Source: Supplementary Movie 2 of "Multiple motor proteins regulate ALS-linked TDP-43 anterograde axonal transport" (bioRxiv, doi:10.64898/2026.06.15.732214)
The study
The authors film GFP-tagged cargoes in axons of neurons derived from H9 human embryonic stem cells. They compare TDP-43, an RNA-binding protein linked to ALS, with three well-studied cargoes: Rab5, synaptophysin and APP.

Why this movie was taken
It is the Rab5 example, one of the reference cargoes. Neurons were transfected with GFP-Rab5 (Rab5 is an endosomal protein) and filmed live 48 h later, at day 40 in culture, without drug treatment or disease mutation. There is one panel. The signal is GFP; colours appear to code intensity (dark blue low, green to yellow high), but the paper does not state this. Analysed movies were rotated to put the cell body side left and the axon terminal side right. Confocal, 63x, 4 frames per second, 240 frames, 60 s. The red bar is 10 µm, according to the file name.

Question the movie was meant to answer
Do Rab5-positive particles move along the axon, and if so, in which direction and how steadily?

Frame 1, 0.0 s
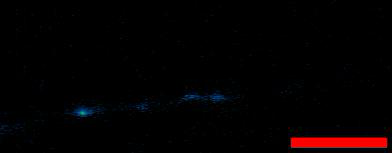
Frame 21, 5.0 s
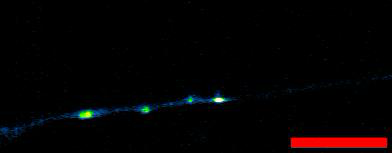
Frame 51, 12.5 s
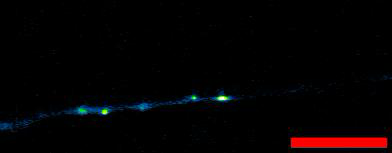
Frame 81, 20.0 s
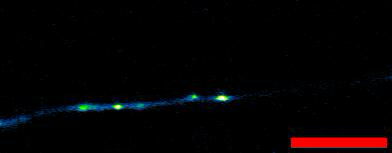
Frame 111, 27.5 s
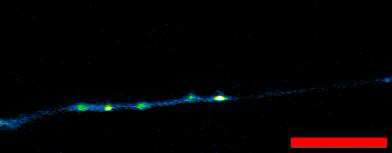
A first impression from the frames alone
A site that releases a fast Rab5 carrier is occupied again within seconds with no visible arrival. The frames show a discrete Rab5 spot at this site at 5.0 s, a carrier running toward the cell body with only faint signal left at the site at 6.8 s, and a spot in place again from about 8.5 s that persists, with fluctuations, to the end. No carrier is seen arriving. From other work, axonal endosomes can form or dock at specific membrane sites. Inference: the site could be a local source of early endosomes (new Rab5 acquisition or budding from a retained compartment) rather than a passive parking place. A dim remnant coming back into focus is the main alternative. If real, release and refilling at one site would be more interesting than the run itself.

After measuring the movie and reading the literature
Endosome site stays occupied as carrier runs
A fast endosome seems to leave a parking site that then refills, but in this single event the site was never empty: a resident spot stayed and dimmed for about two seconds, and whether the carrier passed by or left from there is not settled.

Rab5 marks early endosomes; in axons some sit still and others run toward the cell body. The first reader saw a spot at 5.0 s, a carrier leaving at 6.8 s and a spot back from 8.5 s, and proposed a site that releases a carrier and is refilled.

What failed comes first. I tried to show that the carrier arrived from the distal side. A test against other lines in the same, poorly focused frames does not support it: 11 of 76 shaft lines in frames 18-20, and 22 of 88 in frames 18-19, score as high. The particle is also about threefold dimmer before the site than after it, even relative to shaft brightness. Photobleaching, z-stacks and raw intensities are not available, and no second Rab5 movie exists.

What is seen, in one event: the site was not emptied. Signal is there before the run and at x=193-194 directly after it. It is faintest later, at frames 29-32, and sharpens at frames 34-35 with no track entering. Peak medians are 268, 210 and 295 in frames 23-26, 27-33 and 34-40. Comparable dips recur at frames 126-128 and 202-207, with no departing track that I could detect. So 'gone, then occupied again' is not what the pixels show. The spot at 5.0 s, taken as the resident, lies on the carrier's own line (190.1, predicted 190.8). The cause of the dip (focus, tilt, shape) is inferred; opposite change in the middle endosome is weak support.

Where the carrier came from is unsettled. For pass-by: fitted components sit at the predicted places in frames 18-20, one line fits frames 18-30 with 0.82 px rms and no pause, the streak exceeds 179 of 179 tests at other times, and the carrier crosses 2 of 2 other endosomes that remain. For local release: the failed test above, the brightness jump, and a side lobe at x=187-188 that fades as the carrier leaves. I put pass-by at about 0.6, local release from part of the patch at 0.28, exchange at 0.08 and true emptying with refilling at 0.04.

The paper plots static and motile Rab5, retrograde bias, pausing and velocities (Figs 1D, 2, 3), but I found no site-level departures in what I read. PMC6385319 is nearest: stationary and fast retrograde Rab5 endosomes in axons. Nothing new is established. The refill claim is not supported; release alone stays open for this one event.

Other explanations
1. Local release: the carrier leaves from one lobe of a multi-lobed patch while the x=193 lobe stays. About 0.28. For: brightness jump at the site (0.5-1.0 to 1.3-3.5 of shaft), the lobe at 187-188 fades after frame 22, and the arriving streak is not above same-frame background. Against: components at the predicted positions in 3 of 3 frames (18-20), with no sign of a start or acceleration at the site.

2. Exchange: a carrier arrives, swaps material and leaves brighter without pausing. About 0.08. For: the same brightness jump. Against: nothing shows contact or fusion; arrival itself is uncertain.

3. Emptying, then local refilling by new Rab5 recruitment or budding (the reader's idea). About 0.04. For: sharpening at frames 34-35 with no arriving track. Against: signal stays at x=193-194 right after the run; similar dips recur without a detected departure. A smaller gain of Rab5 by the resident spot is not excluded.

4. Origin further out than the bright distal endosome (x about 219): undecided, since frames before about 15 are dim and out of focus.

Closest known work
Nearest: PMC6385319 (opened passages). Rab5 endosomes in mouse hippocampal axons range from stationary to highly processive, with long-range retrograde bias. Same: cargo, fast retrograde run, stationary neighbours. Differs: no site-by-site account in the passages read. What is left as new: nothing established; only the unexplained brightness jump at the site.

PMC6884526 (opened passages): retrograde TrkB amphisomes stop at boutons or pass without stopping. Differs: Rab7/LC3 organelles, marked boutons.

PMC5802963 (opened passages): Rab7 and TKV puncta pause or stall in fly axons. Differs: not Rab5 departures.

PMC8106955 (abstract only): new early endosomes form from detaching Rab5 domains during the Rab5-to-Rab7a transition. Closest to the release idea; not tested here.

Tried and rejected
- Claim that an arriving streak proves pass-by: weakened. It beats other times (179 of 179) but not other lines in the same frames (11 of 76, 22 of 88 score as high).
- Poor focus as full cause of the dim incoming spot: not supported by shaft normalisation, which leaves about a threefold gap; local focus differences remain possible.
- Frame-21 spot as the resident site: rejected, it is on the carrier's line.
- Arrival in frames 28-34: none seen. The line score does detect the known carrier (2.62 in frames 23-26), but over frames 33-36 it fails (-0.15) because one line does not follow the carrier past the middle endosome.
- Repeated departures from the site: none clear, but that score subtracts a local median and is weak.
- Repeated frames: none seen; lowest differences are in the dim frames.
- Saturation: bright pixels reach 255, so ratios to the bright endosome are rough.

